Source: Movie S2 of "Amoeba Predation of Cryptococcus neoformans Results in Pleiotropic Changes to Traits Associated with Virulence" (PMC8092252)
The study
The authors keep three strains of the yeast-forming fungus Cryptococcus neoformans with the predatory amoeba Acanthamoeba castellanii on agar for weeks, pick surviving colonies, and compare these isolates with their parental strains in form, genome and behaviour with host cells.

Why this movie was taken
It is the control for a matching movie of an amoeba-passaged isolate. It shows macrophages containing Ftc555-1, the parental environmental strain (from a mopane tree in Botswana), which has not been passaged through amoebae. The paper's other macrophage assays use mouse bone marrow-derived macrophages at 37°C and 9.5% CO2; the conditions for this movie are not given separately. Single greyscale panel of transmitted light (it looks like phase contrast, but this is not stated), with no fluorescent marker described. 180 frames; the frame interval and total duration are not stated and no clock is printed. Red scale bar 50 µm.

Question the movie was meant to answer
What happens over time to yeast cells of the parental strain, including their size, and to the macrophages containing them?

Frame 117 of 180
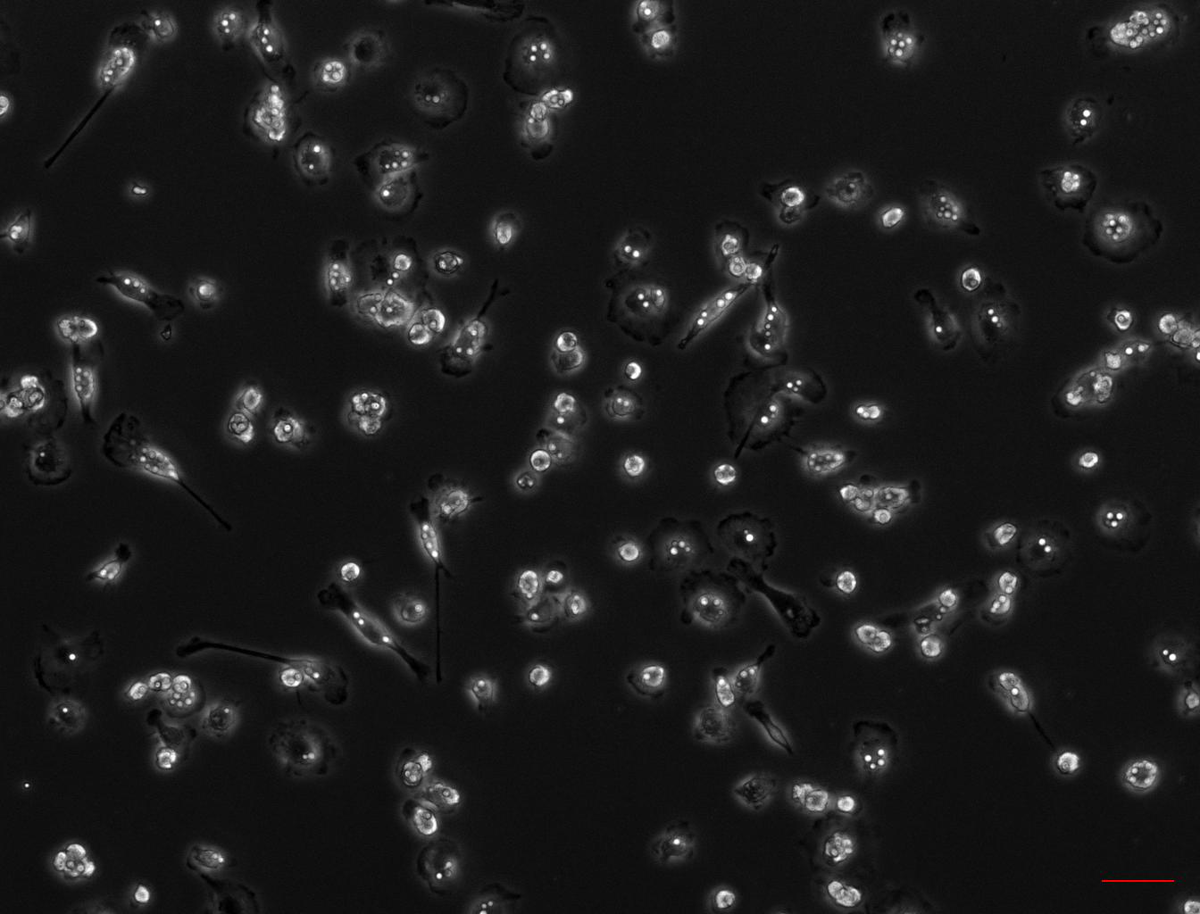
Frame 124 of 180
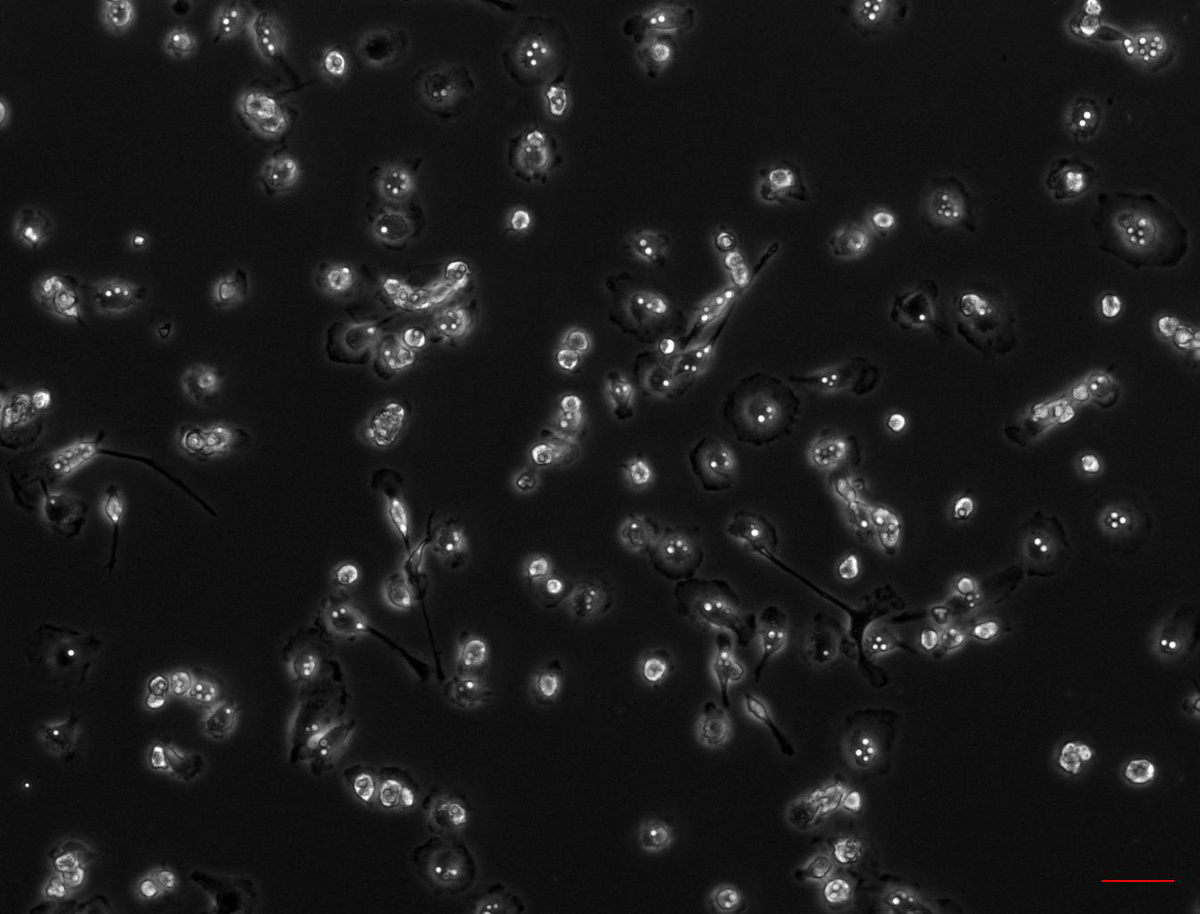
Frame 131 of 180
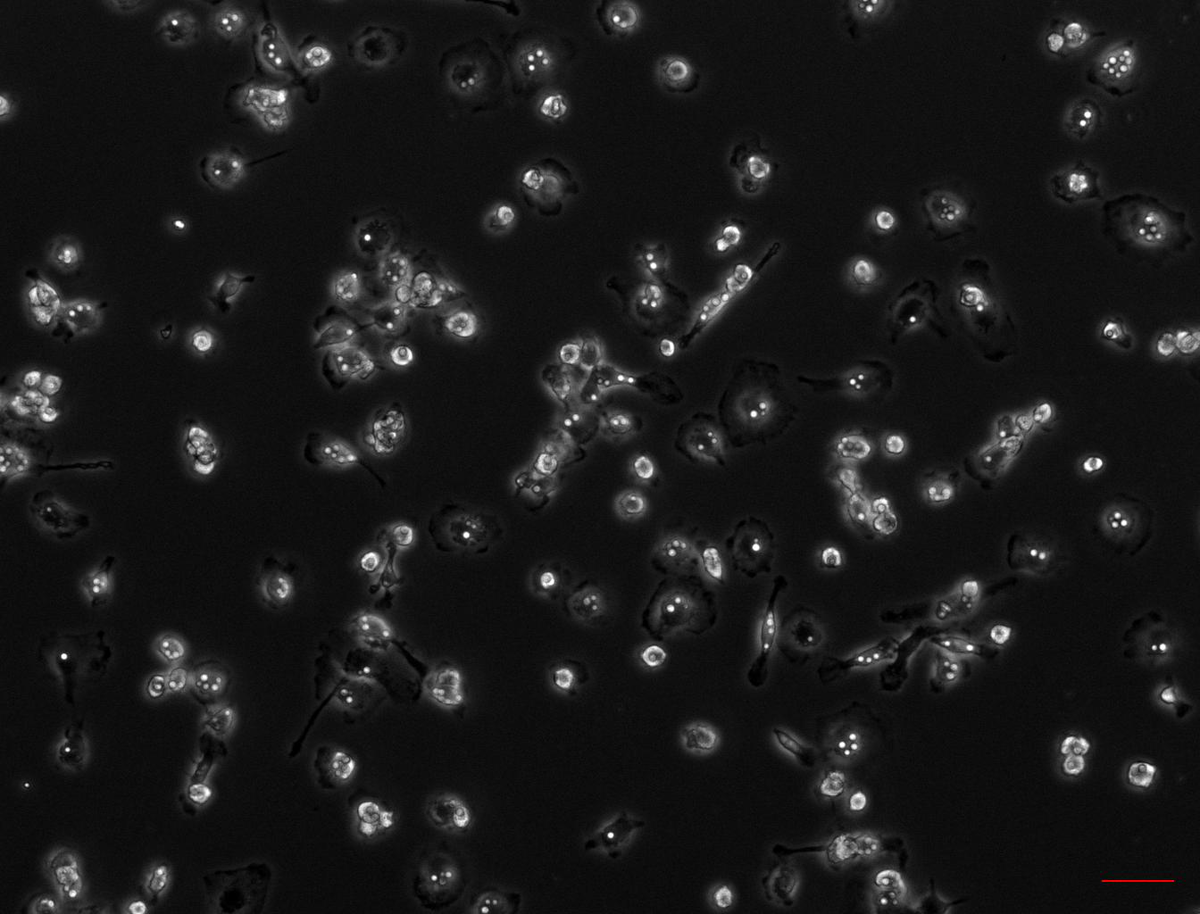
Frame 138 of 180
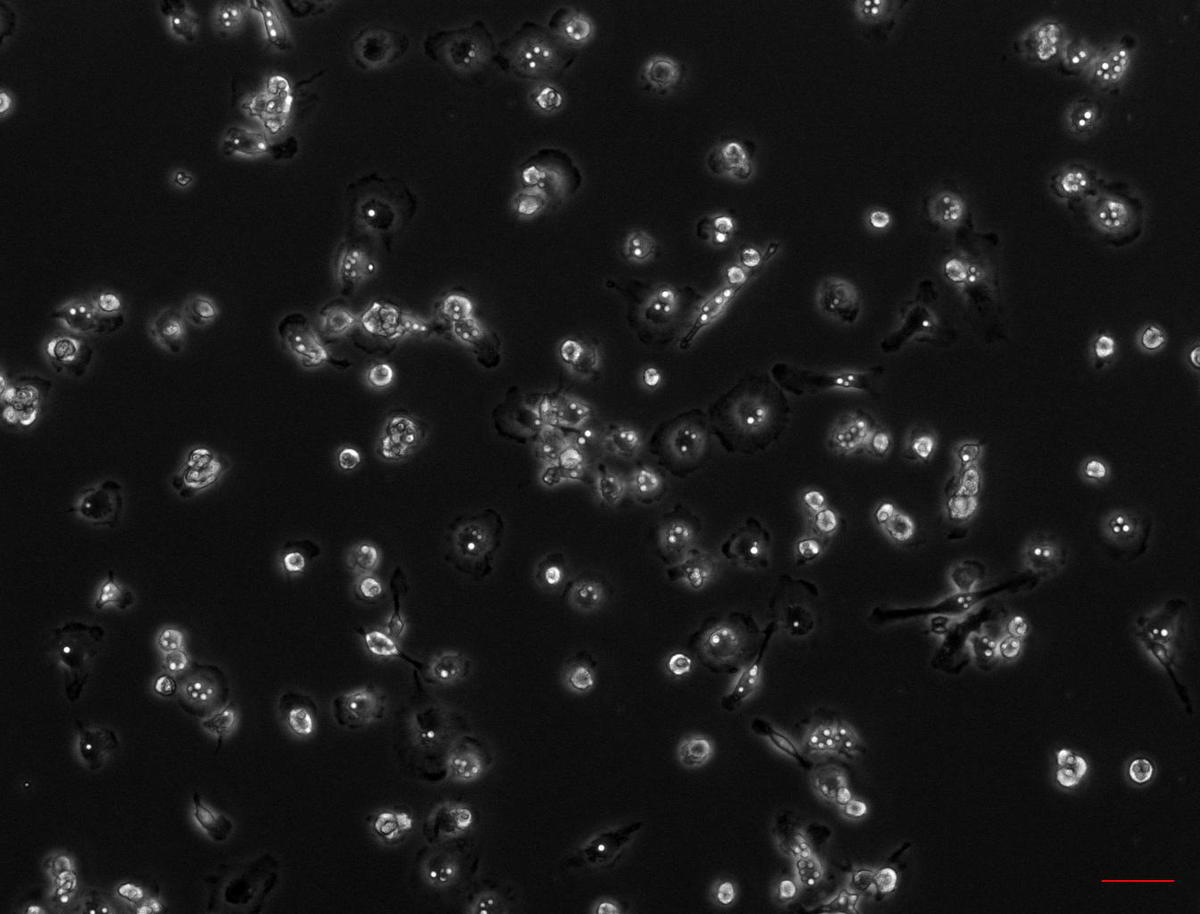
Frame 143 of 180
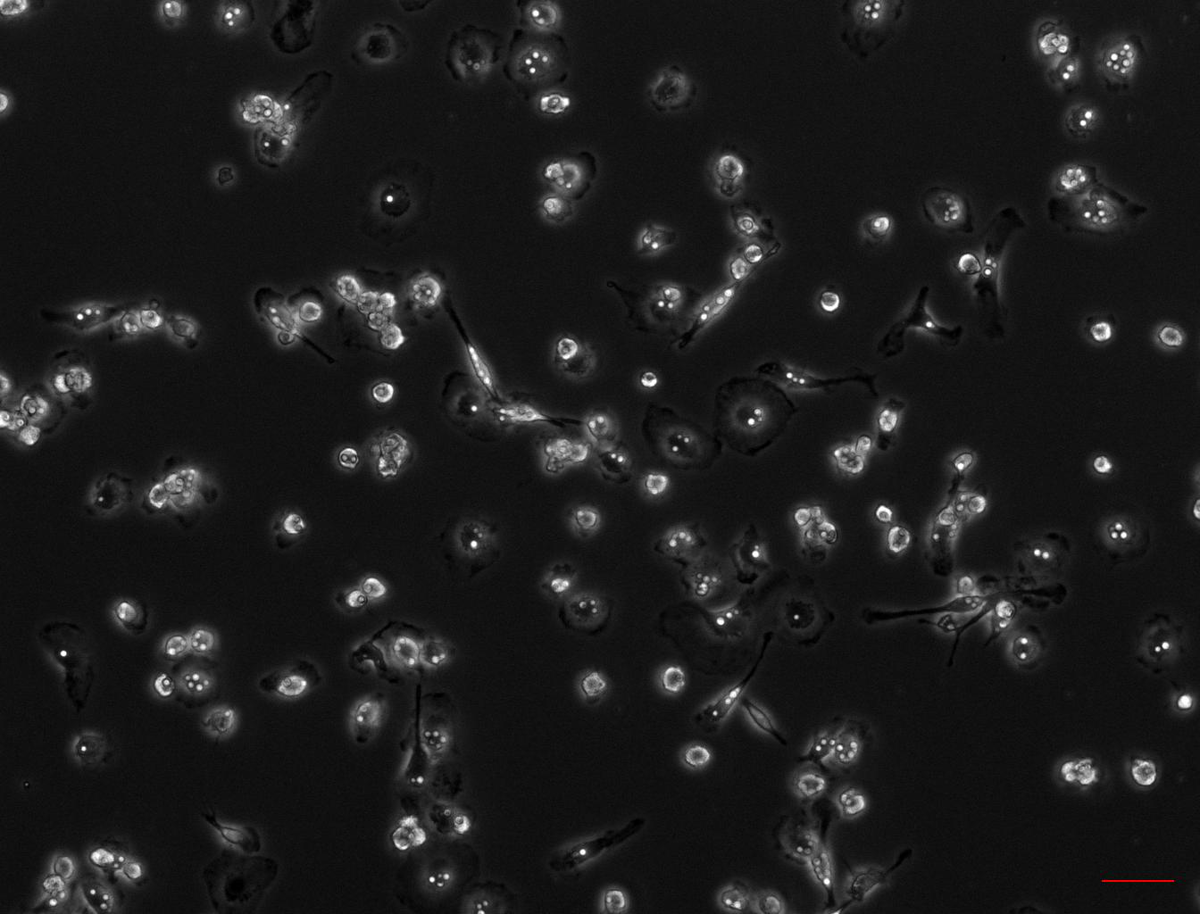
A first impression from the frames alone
An isolated crowded host body changes its contents from about six petal-like rimmed bodies to about eight or more smaller ones. Seen: at frames 117-118 this body stands apart and shows about six rimmed bodies that look larger than the 4 µm refractile yeast elsewhere. At 149-158, with a skirt spread around it, it shows about eight or more smaller round bodies. The notes explain its crowding by several infected hosts drawing together, but that happened earlier. During this window the only clear visitor is a spindle that touches it around 127-131 and leaves. Inference: later aggregation does not fully explain the change. Slow intracellular budding, phagosomes or vacuoles breaking up, yeast left by the visitor, or petals that were rounded macrophages which then flattened are all possible. This is the best place in the movie where parental yeast could be multiplying unseen.

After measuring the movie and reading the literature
Clump's yeast count may change only in appearance
A clump of infected immune cells seems to gain more and smaller yeast, but it already held several stacked cells with about eight yeast, and other infected cells show the same sort of swing simply by rounding up or flattening, so multiplication is neither shown nor ruled out.

The question was whether parental Cryptococcus yeast multiply unseen in one crowded host body, which seemed to go from six large rimmed bodies at frame 117 to eight or more small ones by 149-158.

The test that should have settled it failed. When two or four synthetic yeast were added to the body in frames 149-158, my spot counter did not register them (mean change -0.11 and -0.25). Its lack of trend over frames 110-160 (rho 0.08) therefore cannot be read as constant content. Two of six contrasts were higher late (p=0.018 and 0.034, autocorrelated frames). The size comparison found no change, but its templates stop at 5.3 µm and cannot judge larger petals.

What remains rests on eye inspection of one body, its history, and other hosts. The stills do differ. The early petals, though, are not one kind of object: they are three to five refractile yeast, two rimmed host lobes and a pale sphere on the flank. The late picture counts mostly yeast. By frames 78-93 two or three macrophages were already stacked here, with about eight yeast-like bodies among them. The visitor at 127-131 carries five or six yeast in and about five out, so a gift of one is possible.

Other hosts show what posture can do. An upper-right host shows six counted spots when flat, none when rounded at 102, and mostly six again at 110-124. Of 12 more hosts picked automatically, five could be followed clearly by eye; the two that changed shape swung as well, while three that stayed spread varied less, by two to four. That makes three of three rounding hosts, a small sample with one hand-picked. These swings exceed the claimed change of about two. That the target does the same is inference.

In Movie S1 one crowded body of the passaged isolate contains yeast that grow; no count-up, size-down change was seen there.

The paper uses this movie only as an enlargement control. Its CFU for the strain stays near the starting value at 24 h, compatible with little growth or with balanced growth and killing. The nearest paper opened, from the same group, scored budding directly and found 39.6% of H99 cells replicating in macrophages, so budding here would be ordinary.

Verdict: the appearance is real; multiplication is neither shown nor excluded. Changing visibility in a multi-host clump is the likeliest account (about 75%), hidden budding the main rival (about 20%). A heritable yeast label with a host nuclear dye and z-stacks would decide.

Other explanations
1. Slow intracellular budding: about 20%. FOR: 39.6% of H99 cells replicate in mouse macrophages in 24-h movies; two late-versus-earlier contrasts are up; parental CFU about 0.94 at 24 h allows growth balanced by loss (read from bar). AGAINST: no mother-bud pair seen; the upper-right host stays at five to six yeast when flat from 62 to about 140, and one spread host keeps about five over 33 frames. The counter cannot weigh on this. Field-wide distinct spots fall, 314 to 212, but clumping hides spots, so this does not count against budding.
2. Yeast left by the visitor at 127-131: about 3%. By eye it carries 5-6 yeast at 128-129 and about 5 at 132-135, so loss of one cannot be excluded.
3. Phagosome or vacuole break-up: about 2%. No splitting was seen; the size test does not reach bodies over 5.3 µm.
4. Petals as rounded macrophages: right for the two lobes, perhaps the pale sphere, and part of the best explanation; wrong for the refractile yeast. No nuclear dye to prove it.
5. Compression or frame artefact: unlikely; mean and saturated fraction steady at 15-frame samples.

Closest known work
PMC6021110 (opened in passages): nearest. Same group, mouse macrophage movies, 10x phase, every 4 min for 24 h; 39.6% of H99 cells replicate, first budding peaks at 4-6 h. Same kind of assay; differs in strain and in scoring budding directly. Nothing is left as new if budding occurred, beyond the strain.
PMC1988836 (opened in passages): apposed macrophages fuse and pass yeast, about 2% of infected cells. Shares apposed infected hosts; transfer is not seen here.
PMC9302974 (not opened): transfer between macrophages.
PMC5964189 (not opened): fluorescent tracking of yeast division in macrophages (Candida glabrata), the kind of label needed.

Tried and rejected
LoG counter: over-detected, 16-37 per frame. Template counter: failed its injection test in this body, so its null is set aside. Field-wide spot count: falls in both movies, but clumping hides spots. Size template: capped at 5.3 µm; the Movie S1 growth check used a different width measure, so it does not validate it. Possible natural budding at (1085,200), two spots becoming about five, was rejected as two infected hosts coming together. Control-host track after about frame 145 not used, possible identity shift. Seven of 12 automatic control hosts set aside by eye for tracker loss or touching neighbours.

